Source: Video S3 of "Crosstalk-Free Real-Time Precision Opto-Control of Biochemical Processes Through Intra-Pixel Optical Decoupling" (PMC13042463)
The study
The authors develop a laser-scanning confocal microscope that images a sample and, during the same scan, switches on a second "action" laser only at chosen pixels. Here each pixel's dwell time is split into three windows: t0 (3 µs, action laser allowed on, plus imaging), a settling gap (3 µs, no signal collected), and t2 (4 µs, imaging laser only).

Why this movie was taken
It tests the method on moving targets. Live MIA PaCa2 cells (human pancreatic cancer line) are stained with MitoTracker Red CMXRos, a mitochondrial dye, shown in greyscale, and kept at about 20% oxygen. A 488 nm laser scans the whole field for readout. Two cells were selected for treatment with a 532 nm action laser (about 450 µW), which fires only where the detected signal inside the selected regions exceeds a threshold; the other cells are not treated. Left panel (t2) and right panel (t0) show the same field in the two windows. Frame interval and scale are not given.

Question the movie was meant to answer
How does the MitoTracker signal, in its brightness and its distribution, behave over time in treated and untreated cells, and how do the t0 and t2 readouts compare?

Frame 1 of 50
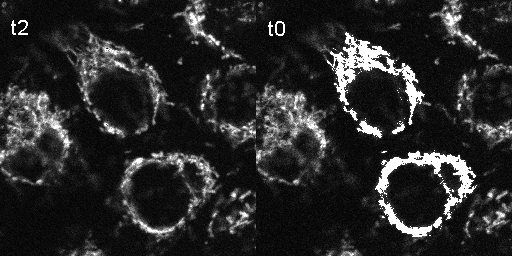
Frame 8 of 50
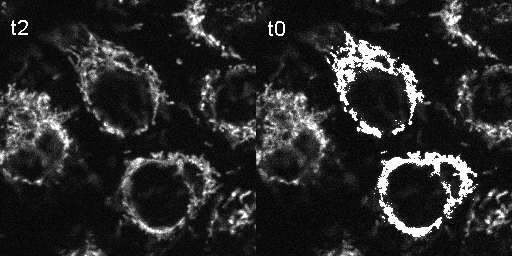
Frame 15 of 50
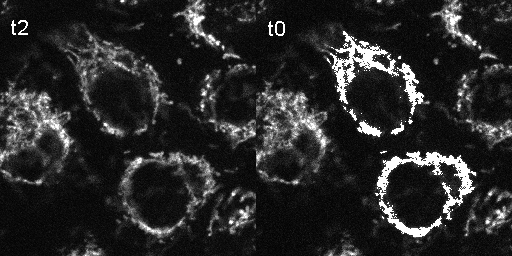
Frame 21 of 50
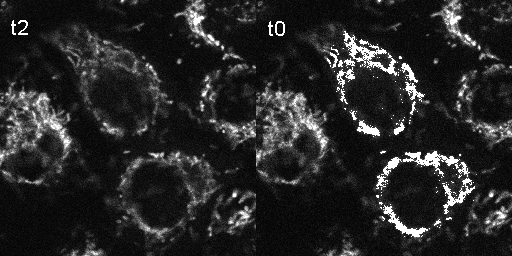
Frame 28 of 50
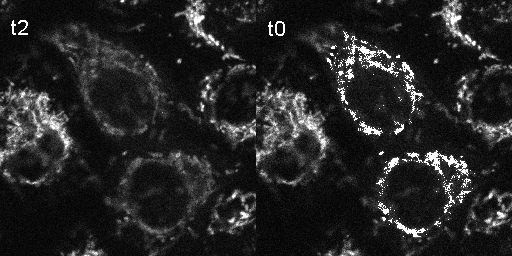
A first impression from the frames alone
Dye loss is sigmoidal: a slow lag, then a steep fall while the number of triggered pixels is shrinking. Seen: the networks dim only slightly to about frame 8, fall fastest at about frames 15-25, then plateau. Over the same frames t0 breaks from solid bands into speckle, and the nuclei start to fill. Known: simple one-step bleaching is fastest at the start. Inference: a damage threshold (antioxidants exhausted, permeability pore opening or depolarization) is crossed, and mobile dye is then released. Self-quenching of concentrated dye in the matrix is a serious alternative: unquenching could hide early loss and brighten released dye. This is the strongest sign that the response is more than bleaching.

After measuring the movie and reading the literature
Mitochondrial dye loss: slow start, then sudden leak
In both laser-treated cells of one movie, dye-loaded mitochondria dimmed slowly for about ten scans and then lost roughly half their signal within about fifteen more while the rest of the cell brightened, which the source paper already plots and attributes to leakage.

The deciding experiments (fixed cells, power series, scavenger or pore inhibitor, lifetime) do not exist here, so the curve and the spread of dye are seen; their cause is inferred.

The observation holds in 2 of 2 treated cells. Mitochondrial signal declines slowly, falls fastest at about frames 16-25, and levels off near 40-46%. The first mask favoured pixels that stayed bright early, which could manufacture a lag. Six other ways of measuring each cell, including pixels chosen from frame 1 alone and the brightest pixels of every frame, kept the acceleration in 12 of 12. Loss per remaining dye at least doubles while the number of triggered pixels falls. The start is not a clean lag in the upper cell, which first loses 8% rather quickly, slows, then accelerates.

Untreated regions stay flat in 4 of 4 once movement is allowed for; one neighbour's apparent 17% loss was movement. The paper's two other movies contain no mitochondria, so they are controls: 3 of 3 treated mCherry nuclei decay without a lag in t2. A generic detector or timing fault is therefore unlikely.

As mitochondria dim, both treated nuclei and untriggered parts of both cells brighten; two untreated nuclei and the background do not. This redistribution, not the sigmoid itself, is the evidence for release: the paper's own mCherry t0 trace is sigmoidal without any mitochondria. Against release as the whole story, only about 30% of the lost signal reappears in the imaged plane, and the lower cell's nucleus fills 4-5 frames late. I put damage-triggered leakage at about 0.75 as the main driver of the steep phase, with bleaching contributing. Self-quenching is unresolved, because two tests by dye load disagree. Pore opening and antioxidant exhaustion are untested.

The source paper already reports this. Figure 4E plots the curve, Figure 4F the cytosolic rise, and the text attributes a 'sharp transition' at 90-100 s to leakage from membrane damage, then conventional bleaching. I viewed all four figures and S1-S5. The same group's femtosecond paper describes a slow decline, then a faster one past a threshold (PMC12257886). Laser-excited CMXRos collapsing mitochondrial potential was published in 2002 (PMC6009383, abstract).

What remains is measurement only: the loss per remaining dye and the 30% recovery. Abrupt asynchronous release by single mitochondria looked tempting, but a synchronous surrogate gives the same timing spread, so it is not claimed.

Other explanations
1. One-step bleaching alone: <3%. Predicts loss fastest at the start and no nuclear filling; both contradicted, 2 of 2 cells. As a contributor it is very likely.
2. Self-quenching: main cause about 15%, contributor about 35%. Against: no early brightening of the mean in 2 of 2 cells. Tests by dye load conflict: bright pixels have earlier midpoints (A 19.3 to 15.9, B 19.0 to 17.2), but brighter sectors tend to be later (r=0.58, n=6; 0.46, n=8). mCherry controls do not test it. Unresolved.
3. Mask selection: tested and rejected, about 1%.
4. Detector nonlinearity, clipping, display scaling: about 2%. Few clipped pixels; mCherry t2 has no lag on the same instrument.
5. Movement or focus: about 2%. Dilated and per-frame-brightest measures keep the shape; untreated regions flat.
6. Trigger feedback: explains part of the plateau, not acceleration, since fewer triggers should slow loss. t0 speckle is what pixels near the threshold would give (inference).

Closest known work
Nearest: PMC13042463 (source, opened): same movie, same curve, same leakage explanation.
PMC12257886 (opened, passages): same closed-loop approach, femtosecond laser, MitoTracker Red in HeLa; a partly treated mitochondrion declines slowly, then 'a more rapid signal decrease after reaching a threshold at about 25 s', read as membrane damage and leakage. Differs in laser, cell and single-mitochondrion scale.
PMC6009383 (opened, abstract only): CMXRos plus confocal laser causes loss of mitochondrial potential, even in non-irradiated mitochondria. No lag kinetics in the abstract.
PMC9146742 (opened, passages): model of TMRM photon stress; rising ROS gives steepening permanent pore opening and dye loss, reduced by cyclosporin A or N-acetylcysteine.
PMC4244163 (opened, passages): TMRM illumination, cyclosporin-sensitive reversible depolarisations; self-quenching checked.
PMC8161535 (opened, passages): mitochondrial dye phototoxicity; no matching curve in passages read.
Left as new: only measurements (loss per remaining dye, about 30% in-plane recovery), no new phenomenon.

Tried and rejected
- Mask-selection artefact: my first mask required early brightness; six other measures per cell keep the acceleration. Rejected.
- Bystander loss in untreated U3 (17%): disappears with the brightest-pixels measure. Movement.
- S2's second nucleus as a lag case: a noisy small mask fitted slightly better with a logistic (RSS 172 vs 175); a larger mask (2745 px) gives steadily falling slopes and prefers an exponential (AIC 7.4 vs 9.4). No lag.
- Asynchronous abrupt release: surrogate reproduces the timing spread. Not claimed.
- Spatial wave: step-time difference 2.9 frames for adjacent blocks, 4.5-5.2 at all larger distances. No wave.
- Dye-load test for self-quenching: opposite signs at pixel and sector scale. Inconclusive.
- Constant-dose law: CV 0.29 for both dose and time. Uninformative.
- t0 brightness: clipped in the movie, not measurable.

